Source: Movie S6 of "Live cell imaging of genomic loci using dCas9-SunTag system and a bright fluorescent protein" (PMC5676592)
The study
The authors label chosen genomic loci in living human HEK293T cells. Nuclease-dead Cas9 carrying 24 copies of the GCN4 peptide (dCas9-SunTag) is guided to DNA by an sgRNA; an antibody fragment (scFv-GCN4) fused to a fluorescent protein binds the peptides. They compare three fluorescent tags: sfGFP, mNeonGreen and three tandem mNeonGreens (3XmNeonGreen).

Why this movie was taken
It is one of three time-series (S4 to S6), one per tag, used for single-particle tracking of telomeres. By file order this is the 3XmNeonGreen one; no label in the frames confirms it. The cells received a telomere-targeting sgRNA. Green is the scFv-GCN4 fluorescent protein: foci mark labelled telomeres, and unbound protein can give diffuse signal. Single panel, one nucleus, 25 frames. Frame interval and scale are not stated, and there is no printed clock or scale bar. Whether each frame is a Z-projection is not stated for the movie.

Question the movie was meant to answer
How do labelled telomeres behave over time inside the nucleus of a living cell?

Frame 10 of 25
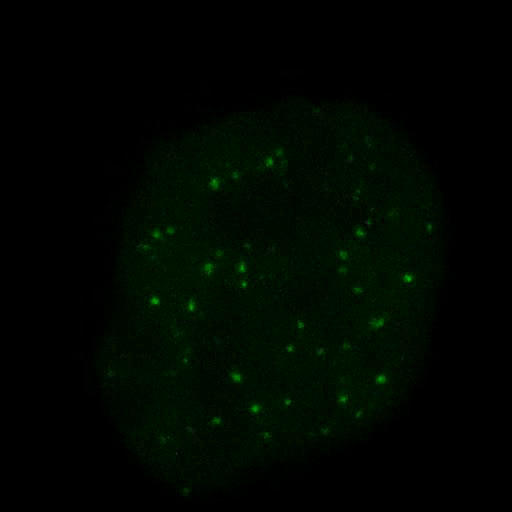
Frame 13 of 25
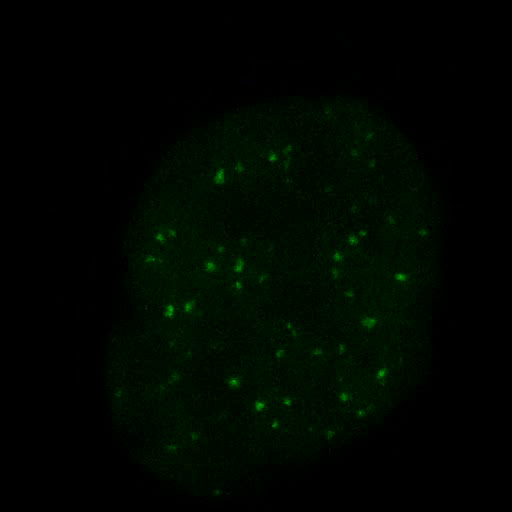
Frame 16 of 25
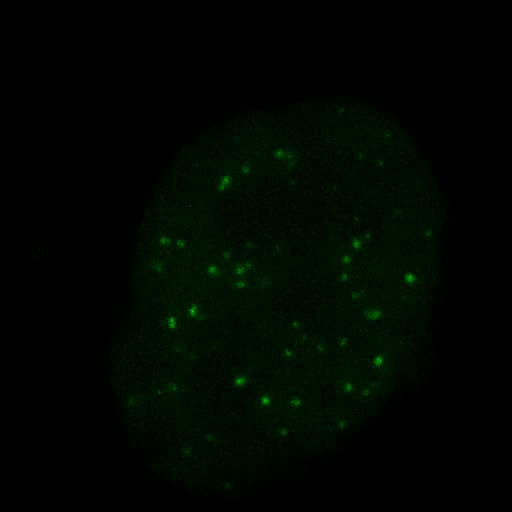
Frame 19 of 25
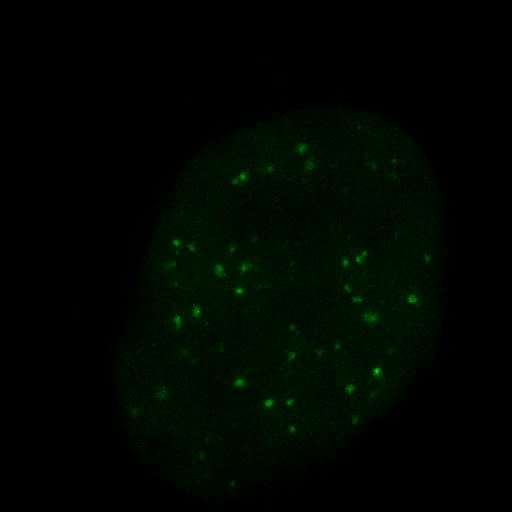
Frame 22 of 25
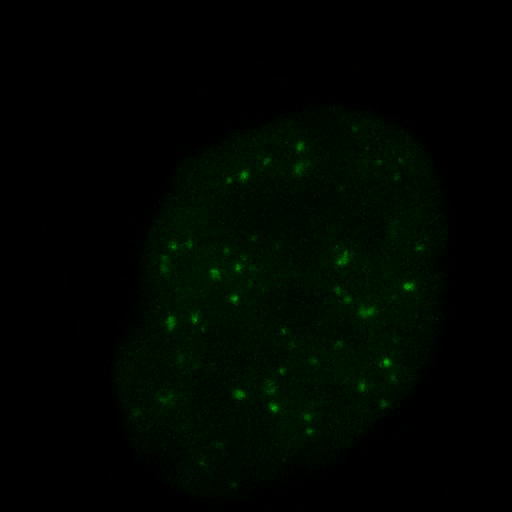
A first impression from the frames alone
A telomere appears to swing through most of a half-turn around its bright neighbour, against the nucleus's net turn. Seen: the dimmer focus lies level with the bright one in frame 9, above and to its right in frames 10-14, about level or slightly below in frames 15-16, below-right in frames 17-19 and almost straight below in frames 21-25. By eye the line joining them turns more than 120 degrees between frames 11 and 21, mostly in one direction, while their spacing varies only about twofold and then stays steady. The notes report only the roughly 45-degree part in frames 17-19. The sense is opposite to the nucleus's net turn of about 11 degrees. The top's rightward shear in frames 17-19 has the right sense but is brief. Inference: the two ends may share a short tether or compartment while one moves around the other, or the nuclear top may roll in depth. Caveat: faint extra spots lie beside the bright focus in frames 11-14, so the partner before frame 15 may be a different telomere.

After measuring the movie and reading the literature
Telomere probably slides past its neighbour, not around
In one pair of spots in one nucleus, a labelled telomere seems to swing half a turn around a brighter one, but it more likely drifts past it and crosses a third, fainter spot on the way, so which spot is which cannot be proved.

The test that would settle this, following each spot's identity through frames 16-18, cannot be run: three spots overlap there, and there is no depth or chromosome label. Everything below concerns one pair in one nucleus.

The apparent swing is in the pixels. The line from the bright top telomere to its partner points up-right at -62 degrees in frame 11 and straight down at 90 in frame 21. Registering to the other telomeres gives -64 to 86, so nuclear rotation does not make it. The line from the bright focus to the left focus holds its direction within about 10 degrees.

It probably is not an orbit. Relative to two telomeres on the left, the bright focus moves about 6 px and the partner about 28. The gap is smallest, 10 px, in mid-turn and widens to 20-23 at the end. Simulated fixed-radius orbits rarely show such a dip (0.4% or less), assuming one partner throughout. The direct fits of line and circle were equal.

A third, fainter telomere lies in the path. It coexists with the upper partner in frames 10-16; the blob of frame 17 sits at its position, and a bright and a dim part are seen from frame 19. The blob is unusually wide in frames 16-17 but narrow in frame 18, which does not show two spots there. Brightness favours the upper telomere passing the faint one. Against that, my tracker linked the faint spot to the lower one, and that link needs smaller steps; the turn would then be about 60-80 degrees.

The displacement, 28 px in nine frames relative to neighbours, lies in the upper tail of ordinary motion: the five most mobile of 39 tracks here move 24-31 px, and the other series reach 30 and 38. Part of it is shared by the group, since the faint spot moves up to 27 px by the same measure. Among long tracks, 0 of 34 close pairs turn by more than 90 degrees (14 in S6, 20 in S5), but that screen missed the reported pair. In shorter tracks 5 of 45 in S5 do, two at an unreliable edge.

The paper reports confined diffusion and single trajectories only. Plant telomeres shifting relative to each other in moving nuclei are the nearest published case I opened.

I put a flyby at 55%, an identity swap at 30%, local roll at 8%, a tethered orbit at 4%, other 3%. No cause of the motion is tested. The finding is ordinary motion made striking by projection.

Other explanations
1. Identity swap: M becomes L, U becomes K or fades (about 30%). For: blob appears at M's place; my automatic linker joined M (frame 13) to L (frame 25) (track 33); M to L needs smaller moves, maximum 7.3 px per frame and 21.1 px in 9 frames. The turn would be from 8-33 deg to about 90. Against: M must about double in brightness; if U becomes K it moves 30.4 px, so the two-spot total is no smaller than without a swap.
2. Local roll or tilt in depth (about 8%). For: the top shifts right in frames 16-19 and the group shares motion; no depth data. Against: A-B direction holds and M, 15 px from B, does not share the shift in the A-C frame.
3. Tethered orbit (about 4%). For: circle and line fit alike in a check. Against: spacing ratio, no sign of a link.
4. Noise, codec or other cause (about 3%). Foci persist with good contrast, but compression hampers frames 16-18.

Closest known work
Nearest: PMC5599988 (opened, keyword passages). CRISPR-labelled plant telomeres follow nuclear movement but change position relative to each other, by up to 2 um in 30 min, with confined diffusion and long-range moves. Same: relative telomere displacement inside a moving nucleus. Differs: plant, distances rather than pair angles. Left as new: only one uncertain large-angle pair in a human cell, no new principle.
PMC2585561 (opened, keyword passages): heterogeneous, constrained non-directional walk of human cancer-cell telomeres at 1 s sampling; no pair-angle analysis in the passages read.
PMC10022681 (opened, keyword passages): confined, subdiffusive loci and chromosome 19 arm orientation; no pair swing found.
PMC5424063, PMC5339855 (opened, keyword search): no pair rotation found.
PMC8195609 (abstract only): coordinated motion of yeast locus pairs.

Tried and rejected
- First registration script was off by one frame and crashed; discarded and redone.
- Five-spot fits sometimes split the bright focus; used only for sub-peak amplitudes.
- Line vs circle rms on registered positions: no discrimination (3.6 vs 3.7). On rounded raw offsets 3.2 vs 4.0; the simulation built on those offsets argues against a fixed-radius orbit only, assumes U is L, and was done after seeing the data.
- Registration residuals reach 7-9 px far from frame 16, hence the A-C reference.
- Auto-tracking misses or mislinks this pair, so it is a weak screen.
- The two largest S5 sweeps rejected (bright neighbouring cell at the edge); three of 94-100 deg are kept.
- Supplement page 5 could not be shown.

